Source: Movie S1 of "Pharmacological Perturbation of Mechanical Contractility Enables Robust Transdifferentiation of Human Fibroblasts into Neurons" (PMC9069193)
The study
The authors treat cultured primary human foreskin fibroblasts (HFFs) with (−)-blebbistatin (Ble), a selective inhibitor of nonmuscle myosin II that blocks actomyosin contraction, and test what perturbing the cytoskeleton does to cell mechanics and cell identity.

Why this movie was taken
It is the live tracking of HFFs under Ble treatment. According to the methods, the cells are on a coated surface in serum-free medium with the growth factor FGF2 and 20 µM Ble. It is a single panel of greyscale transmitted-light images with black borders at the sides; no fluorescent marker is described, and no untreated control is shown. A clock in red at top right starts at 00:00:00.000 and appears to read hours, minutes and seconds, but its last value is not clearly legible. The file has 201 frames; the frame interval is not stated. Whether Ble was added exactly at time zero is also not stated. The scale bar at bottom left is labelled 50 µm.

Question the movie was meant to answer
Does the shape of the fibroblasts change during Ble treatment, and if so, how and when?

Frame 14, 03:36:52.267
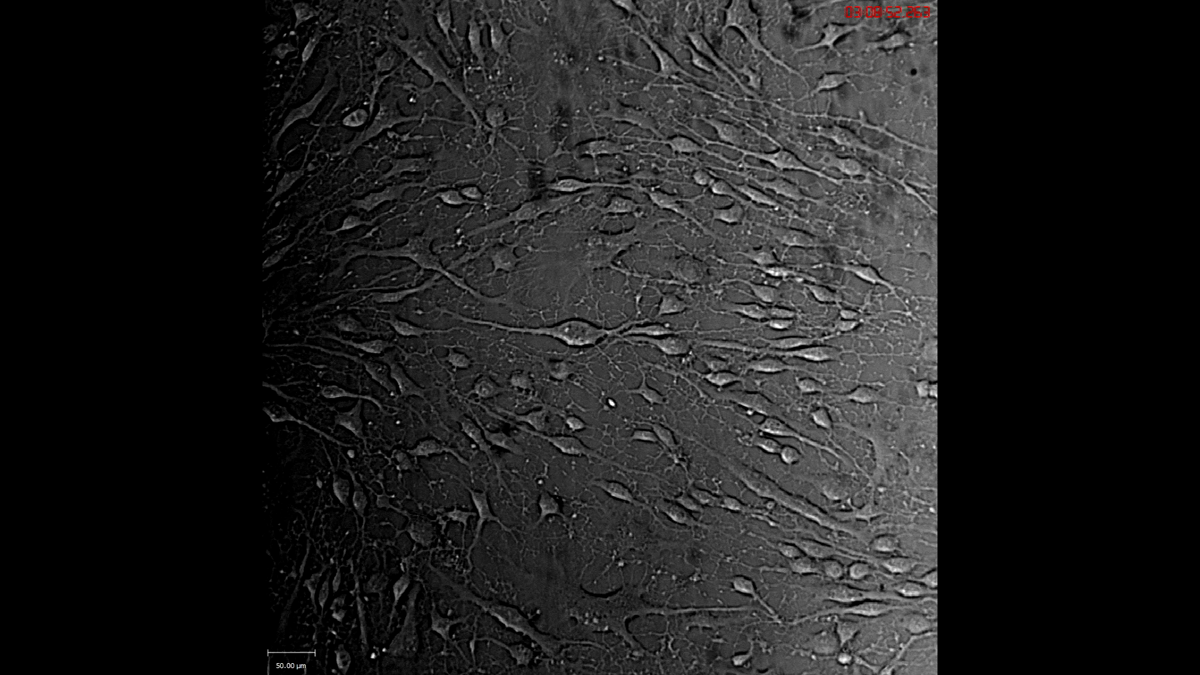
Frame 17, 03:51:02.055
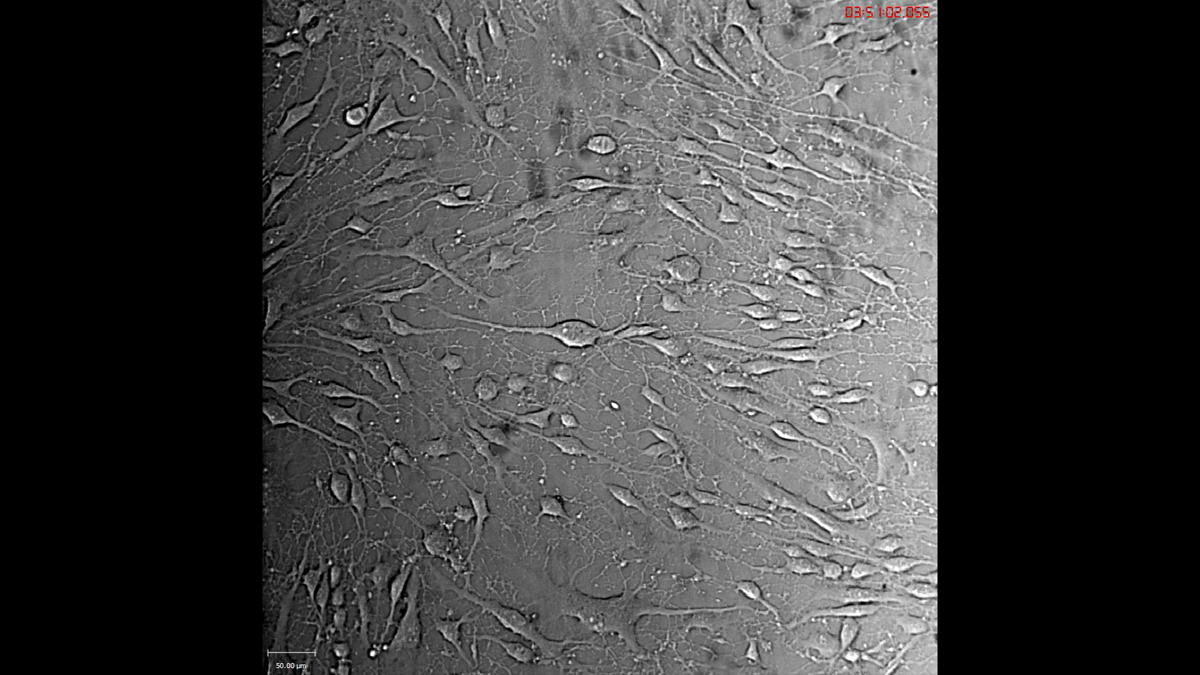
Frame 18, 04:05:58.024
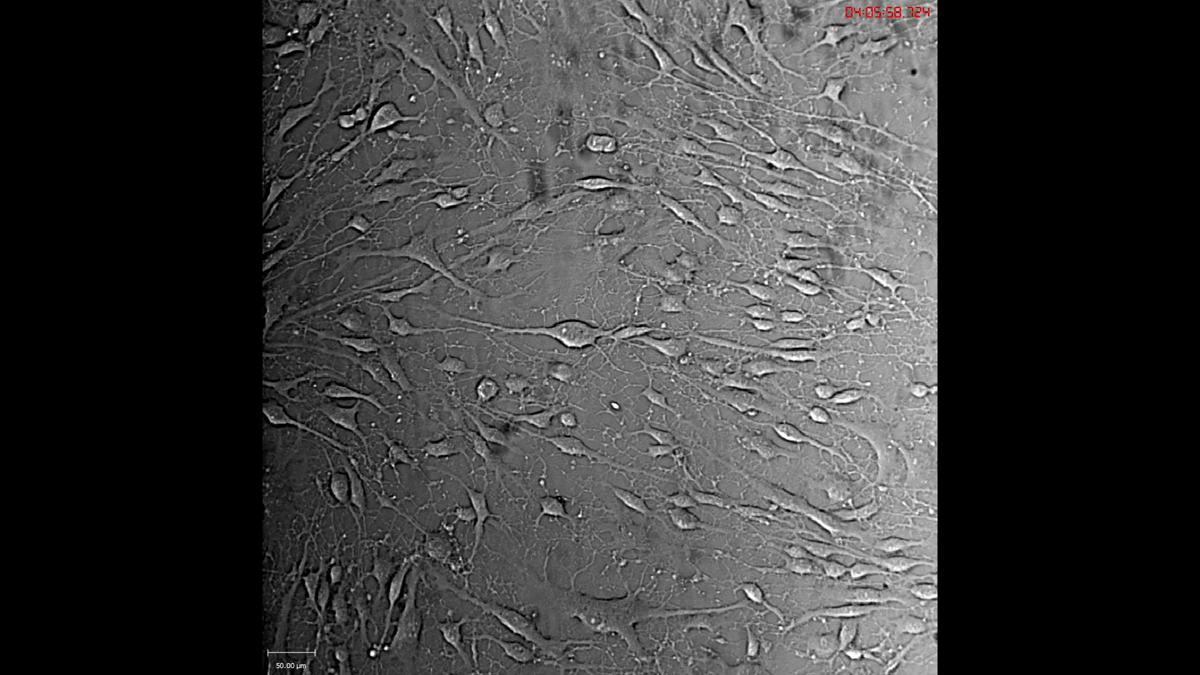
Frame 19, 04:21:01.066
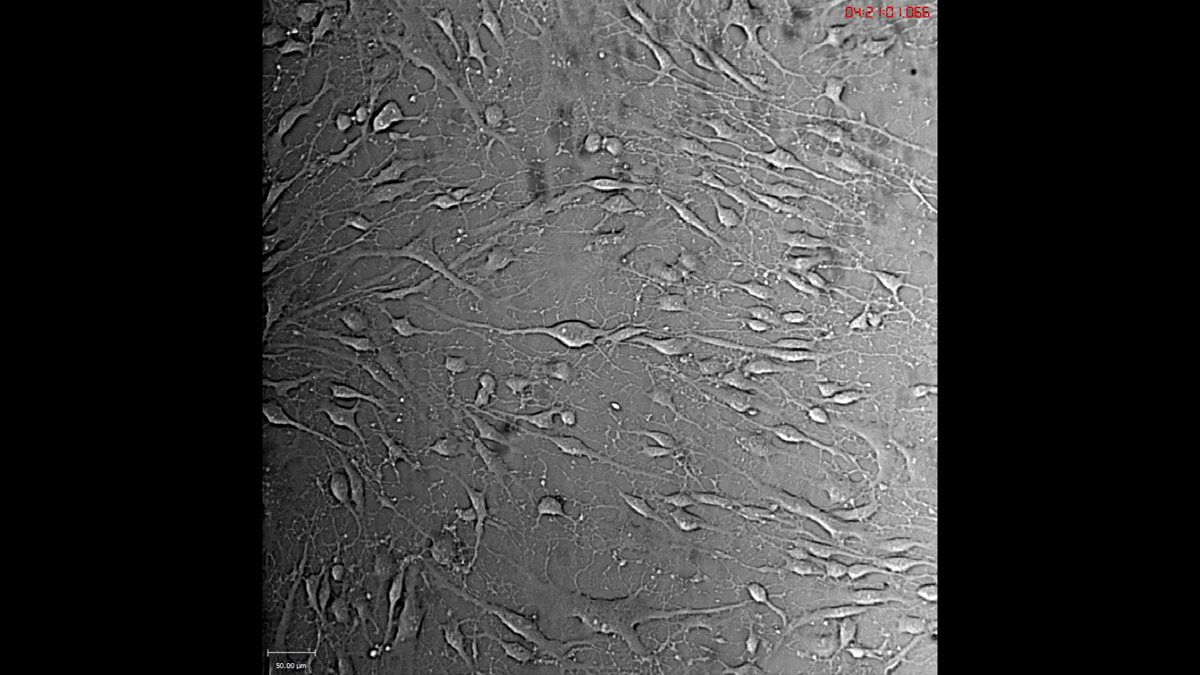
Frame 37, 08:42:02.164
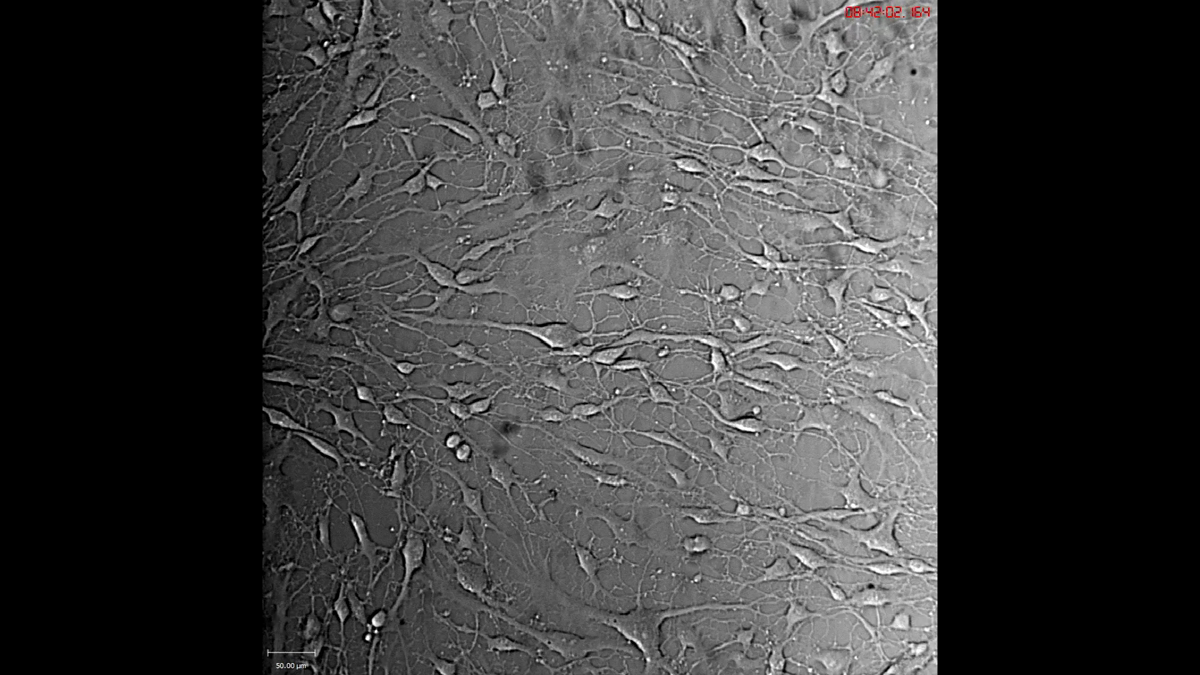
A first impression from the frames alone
Smooth, rounded holes in thin cell regions: the network may form partly by hole opening (dewetting) as well as by outgrowth. Seen: a fine polygonal mesh lies between bodies by frames 14 to 23, later gaps are rounded with smooth concave borders, and a thin, flat area at about frames 109 to 126 is perforated by round holes, with a large circular gap nearby by frame 132. Known: in endothelial cells, loss of RhoA-driven contractility lets thin cytoplasm open transient tunnels by a dewetting-like process. Inference: tension-poor fibroblast lamellae could perforate, and the holes could widen and merge to leave branched strands. This would be a route to a neuron-like outline without neurite-like extension. Overlapping branches of several cells could look the same.

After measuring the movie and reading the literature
Round gaps open temporarily between drug-treated fibroblasts
In fibroblasts whose contraction motor is blocked, smooth round gaps widen over about an hour beside one thin flat cell and at least one is covered again, but 0 of the 4 gaps traced began as a clear puncture inside a single cell sheet.

When myosin II is blocked, these fibroblasts shrink to small bodies and later make a branched network. The first reader asked whether part of that network comes from holes opening in thin cell sheets, as in endothelial 'dewetting', instead of from outgrowth. Two things cannot be tested here: whether a hole lies inside one cell, because nothing is labelled, and whether the drug is the cause, because there is no control movie. The test that could be made, where openings start, came out against the idea in all four openings traced.

The rounded gaps are real. One flat cell changes shape constantly over frames 102-133 and is ringed by smooth round bays and holes. Three openings beside it grew from 165 to 784, 174 to 678 and 382 to 932 square micrometres in 30-75 minutes, mostly with circularity near 0.8, against 0.47-0.59 for the same tracing inside the cell. Drift and focus do not explain this. Re-covering by lamella is clear for one of the three, weak for another and not shown for the third. Across the field, gaps become only modestly more convex, and the trend depends on the threshold.

Followed back, one opening was already a bay against a separate process, one began as a slit against a strand, a third lay between lamella and a crossing strand, and the large circle of frame 132 is bordered by separate cells. In the one merger followed, a strand was lost. Two other flat cells showed no clear internal hole. The early mesh cannot decide the question, since imaging changes between frames 13 and 14.

One early site keeps the idea open. At frames 8-12 a row of dark specks merges into one receding arc, and one strand is drawn out as the edge retreats. The specks lie along a line and only one side shows a moving rim, so two cell edges peeling apart fit as well.

The best reading is that thin lamella edges recede and respread between strands, giving rounded gaps. The tension behind this is inferred. A frame every 15 minutes could miss fast punctures.

The source text, Figs 1-4 and Figs S1-S2 mention or show shape change but not these openings. The nearest known result is endothelial tunnels that open on actomyosin relaxation and reseal. What is left as new is small: temporary round gaps beside one blebbistatin-treated fibroblast. Mosaic membrane labelling every 10-30 seconds would settle it.

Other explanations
A. Hole nucleation in one lamella (cellular dewetting / transcellular tunnel), about 0.12. For: circularity, widening, H1 covered by lamella, low-contractility setting, the row of specks merging at frames 8-12 (1 site). Against: 0 of 4 traced openings and 0 of 2 other flat cells show an internal start; the specks lie along a line and only one side has a visible advancing rim, as a peeling cell boundary would. Mean opening is about 0.14 um2/s (H1) and 0.35 um2/s (H4) against an initial 1.1 um2/s in endothelial tunnels; weak, because mine average over frames.
B. Only overlap of several cells' processes over open substrate, about 0.13. Fits H4, and texture leaves re-covering unproven for H2 and weak for H3. Against: in the perforated cell its own edge moves out and back over H1.
C. Imaging artefact: excluded for the main sequence; it does limit the mesh onset at frame 14.
D. Light or cell stress as trigger: not excluded. Blebbistatin is phototoxic in blue light (abstract of PMC4886532); illumination is not stated.

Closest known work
PMC5490010 (opened), nearest: endothelial transcellular tunnels open when actomyosin relaxes, reach about 10 um radius and reseal by lamellipodia-like extensions. Same: low contractility, round opening, similar size, re-covering by lamella (here clear in 1 opening). Different: endothelial cells, RhoA-inhibiting toxins or raised cAMP, tunnels through a single cell.
PMC10959525 (opened): tunnels open at the thin cell periphery after RhoA inhibition; initial speed 1.1 um2/s. Same differences.
PMC8484915 (search abstract only): myosin II inhibition and neurite outgrowth in human neural progenitors; not holes.
PMC10482382 (search abstract only): surface tension and actin cables at concave fronts; not myosin-blocked fibroblasts.
From memory only, untested: myosin IIA loss makes fibroblast lamellae incoherent and dendritic; line tension sets concave arcs between adhesions; holes close by fusion at self-contacts (17 did not return these).
Left as new: at most a description of temporary round lamella gaps in one blebbistatin-treated fibroblast. Search covered open-access titles and abstracts only.

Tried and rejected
First ray tracing of H1-H3/H5 used misplaced seeds and is discarded; repeated with overlays in a check. H5 outline rejected (ragged). H4 before frame 126 rejected (areas jump 16-934 um2). Dark-column arc width did not isolate the arc; only edge position from frame 10 on is used. An earlier statement that H3 is covered one frame later is weakened by the texture test, and re-covering of H2 is not shown. Texture itself overlaps for the thinnest lamella (0.029), so it is not decisive alone. Second early candidate (x 575-685, y 190-280): receding edges, no clear internal puncture. Central and right-margin flat cells: no clear internal hole.

